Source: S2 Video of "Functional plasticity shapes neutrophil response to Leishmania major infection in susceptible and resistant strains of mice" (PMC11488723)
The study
The authors compare how neutrophils from BALB/c and C57BL/6 mice respond to Leishmania parasites, looking at parasite uptake and at release of extracellular DNA traps (NETs), in culture and in the skin.

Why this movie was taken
It is part of the intravital imaging of the ear skin of living, anaesthetised mice after injection of a small focus of L. amazonensis into the dermis. Neutrophils are labelled by intravenous anti-Ly6G-BV421 (blue). Sytox Green (green), also intravenous, stains DNA that is outside cells or in cells with leaky membranes. Parasites are shown in red; the caption calls them CFSE-labelled, while the methods describe RFP-expressing parasites. Blue over green appears cyan, blue over red magenta. Single-panel confocal view, 20X. Imaging began about 2 h after injection; the related figure states one image per minute for 45 min, but this file has 37 frames and no clock. The mouse strain is not stated for this movie. Scale bar 50 µm.

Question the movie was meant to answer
How are neutrophils, parasites and Sytox-stained DNA arranged around the injection site, and does this change with time?

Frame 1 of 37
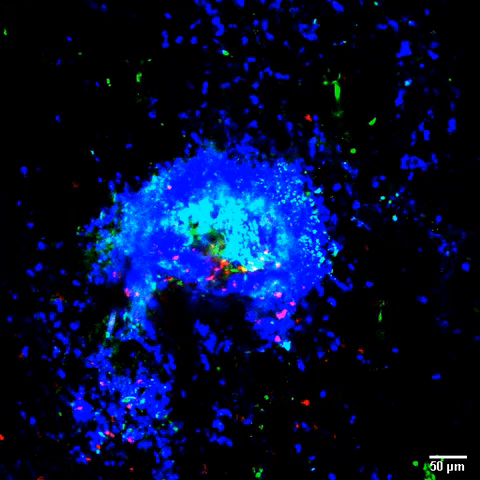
Neutrophils have already swarmed onto the injection focus in the ear dermis, roughly two hours after *L. amazonensis* was deposited. Ly6G-labelled cells are packed into a mass about 300 µm across, too dense to resolve individually, while about two hundred separate neutrophils or small groups, many of them elongated, lie in the surrounding dermis and a looser second cluster adjoins the mass. In other wounds, neutrophils clustering on dead tissue release LTB4 that draws in more distant neutrophils [PMC7372224]; that probably built this swarm, and the needle injury itself would contribute.

The swarm's interior contains much exposed DNA: Sytox overlaps Ly6G strongly in the core, with scattered cell-sized or smaller spots toward one flank. This fits NETs, but also neutrophils dying with leaky membranes, since Sytox cannot separate the two. Sytox-positive objects without Ly6G farther out may be damaged skin cells.

Parasites concentrate along one side of the core and in the second cluster. Many coincide with Ly6G, suggesting uptake or close contact, and others lie free in the outlying dermis. Beside the core is a gap with Sytox but little Ly6G, and parasites at its edge overlap Sytox instead, so they lie among exposed DNA or are leaky themselves.

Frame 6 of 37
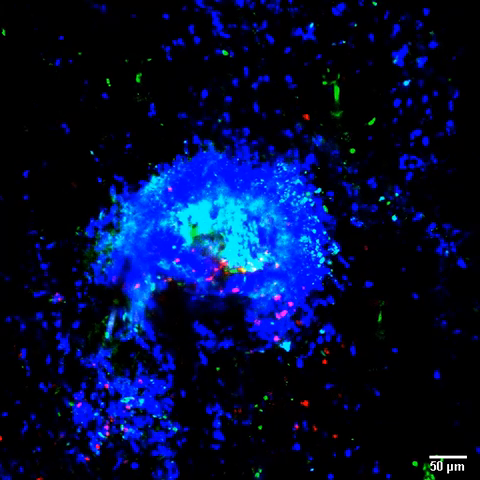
Neutrophils are still being recruited: cells in the surrounding dermis crawl toward the swarm from several sides. Of the separate Ly6G-labelled cells that shift by more than about 4 µm, roughly 50 of 67 end closer to the mass and 9 end farther away, moving about 2 µm per frame, while Sytox-positive objects among them stay still. This shared direction implies an attractant spreading from the swarm; LTB4 would fit, but the movie does not report it. The mass keeps its outline, so arrivals are too few, or packed too tightly, to enlarge it over these frames.

The Sytox-stained core and the spots along its flank stay in place. DNA exposure therefore largely preceded imaging, and the material is held there, as either NETs anchored in matrix or immobile dead neutrophils would be. The gap beside the core gains Ly6G signal, and its Ly6G-poor area falls by nearly half. Neutrophils may be edging in, or injected antibody may be reaching cells already there.

One outlying parasite to the side of the swarm comes to overlap Ly6G as a neutrophil reaches it; contact cannot be told from uptake. A parasite in the swarm's flank shifts about 10 µm, while most free parasites outside remain unmet and nearly stationary.

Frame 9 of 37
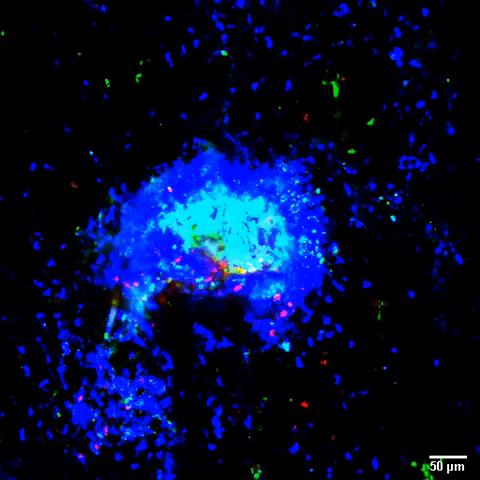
The DNA-rich core of the swarm now covers a larger area: Sytox overlapping Ly6G extends to both sides and fills in gaps, mostly over the last two frames, while the neutrophil mass keeps roughly its outline. More neutrophils may be releasing chromatin or losing membrane integrity, or intravenous Sytox may be reaching DNA already exposed. However, the optical plane probably shifted too, because distant Sytox-positive objects change shape and several outlying parasites dim over the same frames. A slice through a wider part of an existing core would look similar, so growth is not yet established.

Parasites along the core's edge keep their positions, consistent with being held by packed neutrophils or matrix, whereas one overlapping Ly6G in the second cluster moves about 9 µm, as if carried or pushed. The outlying parasite reached earlier loses its Ly6G overlap as the neutrophil lying over it shifts on, and it also fades, so that contact was brief or has left the plane and should not count as capture.

Neutrophils in the outer dermis keep converging on the swarm: about four in five of those that move measurably end nearer to it. Fewer are visible next to the swarm on the side away from the second cluster, through arrival, the plane shift, or both.

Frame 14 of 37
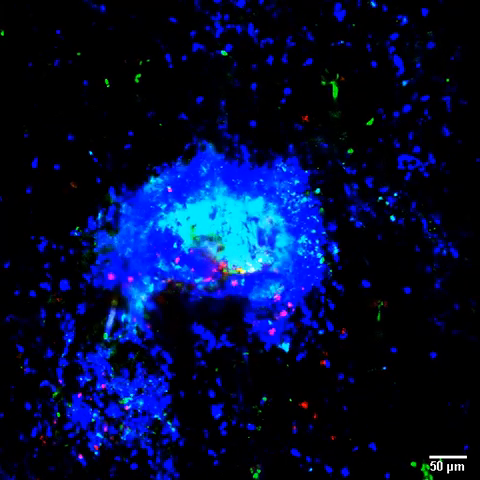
Neutrophils continue to crawl toward a swarm whose size has settled. Most tracked cells that move outside it end closer (about 62 of 78), at roughly 2 µm per frame, yet the mass keeps its outline, so arriving cells may pack in, spread in depth, or replace cells that lose signal. The DNA-rich core stops widening: Sytox stays nearly constant for most of the interval, then weakens along one flank, so the earlier expansion was probably at least partly a change in optical depth. Continuing chromatin release is still possible, but this interval does not show it.

In the gap beside the core, Ly6G rises further while Sytox slips back, so this filling does not simply follow the core's changes; neutrophils entering or antibody penetrating could produce it.

Parasites overlapping Ly6G at the swarm's edge brighten and shift by about 6–9 µm. Neutrophils may be carrying or jostling them, though some outlying parasites reappear at the same time, as a focus shift would also produce. Parasites deeper along the core edge barely move, which fits confinement among packed cells, debris or matrix; it does not establish trapping by NETs.

Beside the second cluster, several neutrophils form a nearly continuous file, perhaps following a vessel or collagen tract.

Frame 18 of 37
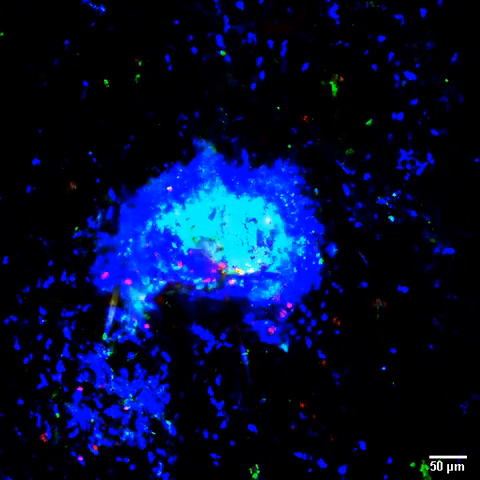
Parasites at the swarm's margins are being moved slowly, while those along the DNA-rich core stay put. One parasite overlapping Ly6G at the swarm's outer edge and another in the second cluster each travel about 8 µm, in small steps from frame to frame. They head in different directions past nearly stationary neighbours, so tissue drift does not explain it. Neutrophils are probably carrying or pushing them, which strengthens the earlier suggestion of carriage without proving uptake.

Sytox overlap again fills the core's flank, mostly in the last two frames, and a parasite-like spot reappears within it. Straight structures, probably hair shafts, lengthen at the same time and the spots along that flank thin out, so a depth change is the likelier explanation than fresh chromatin release. The Ly6G-poor gap beside the core is by contrast nearly closed, and parasites at its edge that showed little Ly6G now overlap it.

The neutrophil file beside the second cluster opens into separate cells as the plane shifts, so whether it marks a vessel or tract stays open. Outer neutrophils keep crawling toward the swarm (about 59 of 79 that move), without visibly enlarging it.

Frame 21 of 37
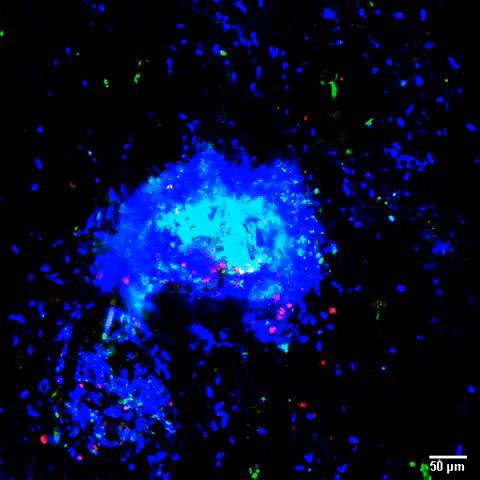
The apparent growth of the DNA-rich core reverses: Sytox signal withdraws from the flank it had just refilled, and the parasite-like spot there vanishes. The core is nearly steady until the last frame, when these changes arrive together with fading hair-shaft-like structures and brighter outlying parasites. Exposed chromatin, whether NETs or dead cells, is unlikely to clear from so wide an area in one frame, so the optical plane probably moved. The preceding filling is therefore best read as depth, not new DNA release. Ly6G in the former gap beside the core does not withdraw, so that change has a separate cause.

The second neutrophil cluster resolves into more separate cells, with several extra parasites among them. These were probably already there at another depth, rather than newly delivered.

Before that jump, the Ly6G-overlapping parasite at the swarm's outer edge keeps creeping outward by a few micrometres while its neighbour stays put, then fades. That still favours carriage or pushing by a neutrophil, though its loss could be the plane shift.

Outer neutrophils remain motile and mostly head inward; about 39 of 52 that move measurably end nearer the swarm, at around 3 µm per frame.

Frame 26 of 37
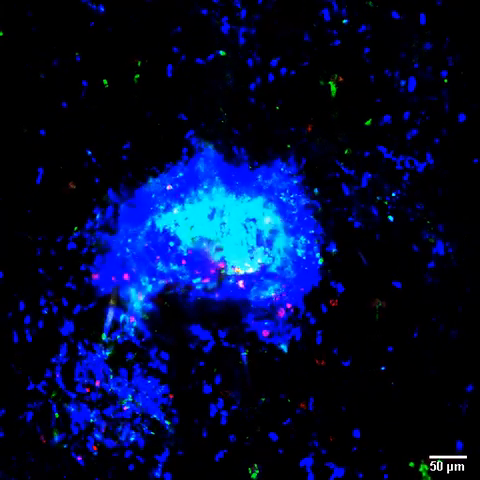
Neutrophils stream inward while parasites are relocated in short, independent steps around a swarm of steady size. About 67 of 83 outer neutrophils that move measurably end closer to the mass, which argues that it still emits an attractant. In the lobe at its edge, one Ly6G-overlapping parasite shifts about 10 µm outward while two beside it stay put; another in the second cluster moves a similar distance. Neutrophils are probably carrying or pushing them, since a shift of the whole tissue would move the neighbours too.

Two parasites outside the swarm move as well. One travels about 14 µm toward the swarm, mostly mid-interval, past a stationary Sytox-positive object and with no clear Ly6G overlap. Another beside the lobe starts with Ly6G overlap, moves about 10 µm in the first few frames, then stops and loses the overlap. The first may ride in an unlabelled phagocyte or swim by itself; the second may have been carried by a neutrophil that left or slipped out of plane.

The DNA-rich core shrinks slightly, then refills along one flank over the last two frames, as outlying parasites dim and shaft-like structures return, again suggesting depth. The bright parasite at the second cluster's margin also fades, so its loss is not evidence of killing.

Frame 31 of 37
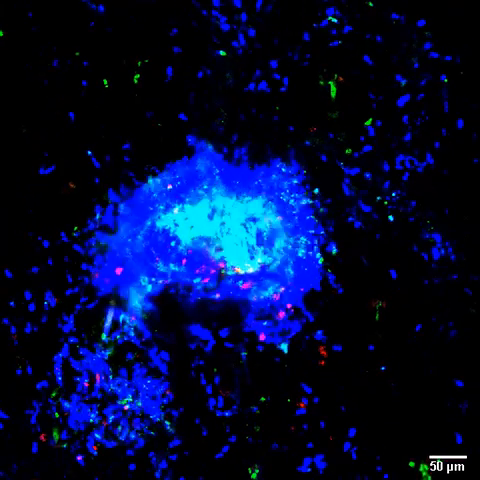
Parasites are still being relocated within a swarm that stays essentially the same size. At the swarm's flank near the second cluster, one Ly6G-overlapping parasite moves about 12 µm, fastest over the last two frames, while its neighbour holds position and then fades. The moving signal also looks larger, perhaps because a small adjacent parasite joins it or it comes into focus; this is not evidence of multiplication. The parasite in the lobe continues outward by roughly 7 µm past a nearly fixed pair. Such persistence fits carriage by crawling neutrophils better than random jostling, though uptake remains unproven.

Outside the swarm, one free parasite signal brightens and extends into two parts without clear Ly6G overlap, while another nearby disappears. Movement or depth could explain both, so neither division nor killing follows.

The DNA-rich core recedes along one flank over the last two frames, as a shaft-like structure dims, again favouring a depth change over chromatin loss. Neutrophils around the swarm keep approaching it: about 56 of 72 that move measurably end closer and 9 end farther away. Recruitment therefore continues, although the mass does not visibly expand.

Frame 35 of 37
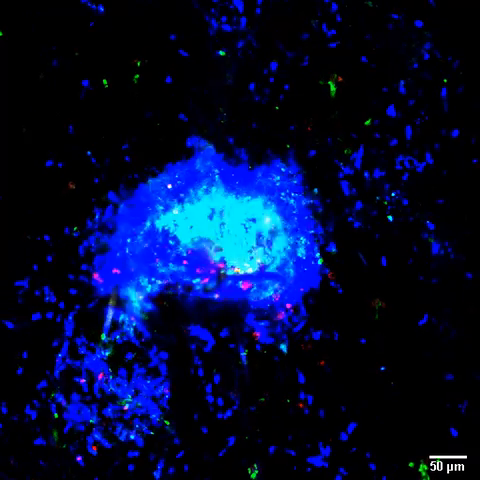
Parasites outside the swarm are now moving as much as those inside it. The elongated free signal beyond the lobe proves to be at least two objects: one part shifts about 20 µm toward the lobe and dims, while the other stays put, so division is not needed to explain it. Another parasite appears at the swarm's edge in a short line of neutrophils, overlaps Ly6G clearly at first, and travels roughly 18 µm along the edge as that overlap weakens. A neutrophil may have carried it; unlabelled phagocytes or parasite motility could drive the first.

The Ly6G-overlapping parasite in the lobe shifts another 8 µm or so, now sideways past its fixed pair. Ly6G signal around it thins, perhaps as neutrophils disperse. At the opposite flank, the previously moving parasite nearly stops and its signal shrinks, while its faded neighbour brightens, so that fading was not killing.

The DNA-rich core fills on one side, mainly in the last frame, as a shaft-like structure strengthens and outlying parasites dim; depth remains the likelier cause. Outer neutrophils still move mainly toward the swarm, about 55 of 73 that shift measurably, without enlarging it.

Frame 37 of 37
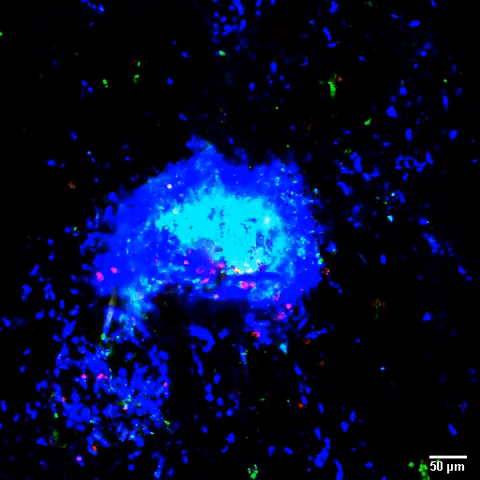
The system ends with neutrophils still converging on a swarm of nearly constant size around a DNA-rich core. Even over these last frames, about 18 of 25 outer neutrophils that move measurably end nearer the swarm. Their steady approach, without spread of the mass, fits cells packing in or arriving out of plane.

The Sytox-stained core barely changes. Across the movie it swelled and shrank four times, each in step with probable depth shifts, so DNA exposure largely preceded imaging, and NETs remain indistinguishable from dead neutrophils. The gap beside the core, in contrast, stays filled with Ly6G, the one lasting change inside the swarm.

The Ly6G-overlapping parasite in the lobe now pauses beside its fixed pair, so its movement was stop-and-go, as with a carrier cell that halts. In the second cluster, a parasite at the margin moves about 9 µm, mostly in the first step, while one next to the middle of the cluster stays and only changes outline. Another appears among neutrophils there, by movement or depth. The parasite skirting the swarm shifts about 8 µm and one beyond the lobe about 7 µm, now with little Ly6G overlap.

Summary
Neutrophils had already built a swarm about 300 µm across at the *L. amazonensis* deposit by frame 1, about 2 h after injection. Its DNA-rich core, where Sytox overlaps Ly6G, lies inside a Sytox-poorer neutrophil rim, and a looser second cluster adjoins it.

Recruitment continued through frame 37 (about 36 min, if one frame per minute). Among separate neutrophils followed for at least five frames and displaced by more than about 8 µm, 196 of 225 ended closer to the swarm and 19 farther away, travelling about 2–3 µm per frame, while Sytox-positive objects between them stayed still. Inward movement dominated in every interval. In other wounds, LTB4 from clustered neutrophils directs such movement [PMC7372224]; no attractant was imaged here. The swarm nevertheless kept its approximate size.

The core widened and receded repeatedly (wide near frames 11, 20, 27 and 36), alongside signs of changed focus, so new DNA release is not established. A Ly6G-poor gap beside the core filled with Ly6G by about frame 20 and stayed filled.

Parasites along the core edge largely stayed put, whereas some at the margins moved about 7–12 µm between notes, often overlapping Ly6G and probably carried or pushed. Some outside moved up to about 20 µm (frames 21–37), with or without Ly6G overlap.

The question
The movie answers the arrangement clearly and the change over time partly. Neutrophils surround and overlap a central zone of Sytox-stained DNA; parasites gather along one edge of that zone, in the adjoining lobe and in the second cluster, with a few scattered outside (frames 1, 9, 21, 31 and 37). This layout persists, while outer neutrophils converge on it and marginal parasites move.

Core area fluctuates (frames 9, 21 and 37), but a single plane cannot separate DNA release from depth change. In the study's companion movie of another swarm (S3 Video), Sytox signal instead spreads steadily to several times its starting area, so progressive exposure is detectable there and absent here. Sytox cannot distinguish NETs from dead neutrophils, overlap does not prove uptake, and parasite killing cannot be judged. The start of swarming was not recorded.

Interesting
1. Neutrophils thin out beside the swarm, on the side away from the second cluster, by more than half between frames 6 and 32, compared at similar apparent depth. Cells there move almost only inward, so they probably joined the swarm faster than they were replaced. The direction is fairly certain, the depletion less so, because slow depth drift could add to it. Test: track cells in z-stacks from injection, with and without LTB4-receptor blockade.

2. The Ly6G-poor gap beside the core closes while the core's Sytox area fluctuates, and parasites at its edge come to overlap Ly6G. Neutrophils may invade the last uncovered part of the deposit, or injected antibody may slowly penetrate it. The filling is fairly certain, its cause not. Test: repeat with genetically labelled neutrophils.

3. Parasites at the core edge stay put while some marginal ones move. Dead cells, packing or NETs could immobilise them, with live phagocytes relocating the rest. The contrast is moderately certain, its cause not. Test: track parasites in 3D with a pan-phagocyte label and citrullinated-histone staining, then give DNase.

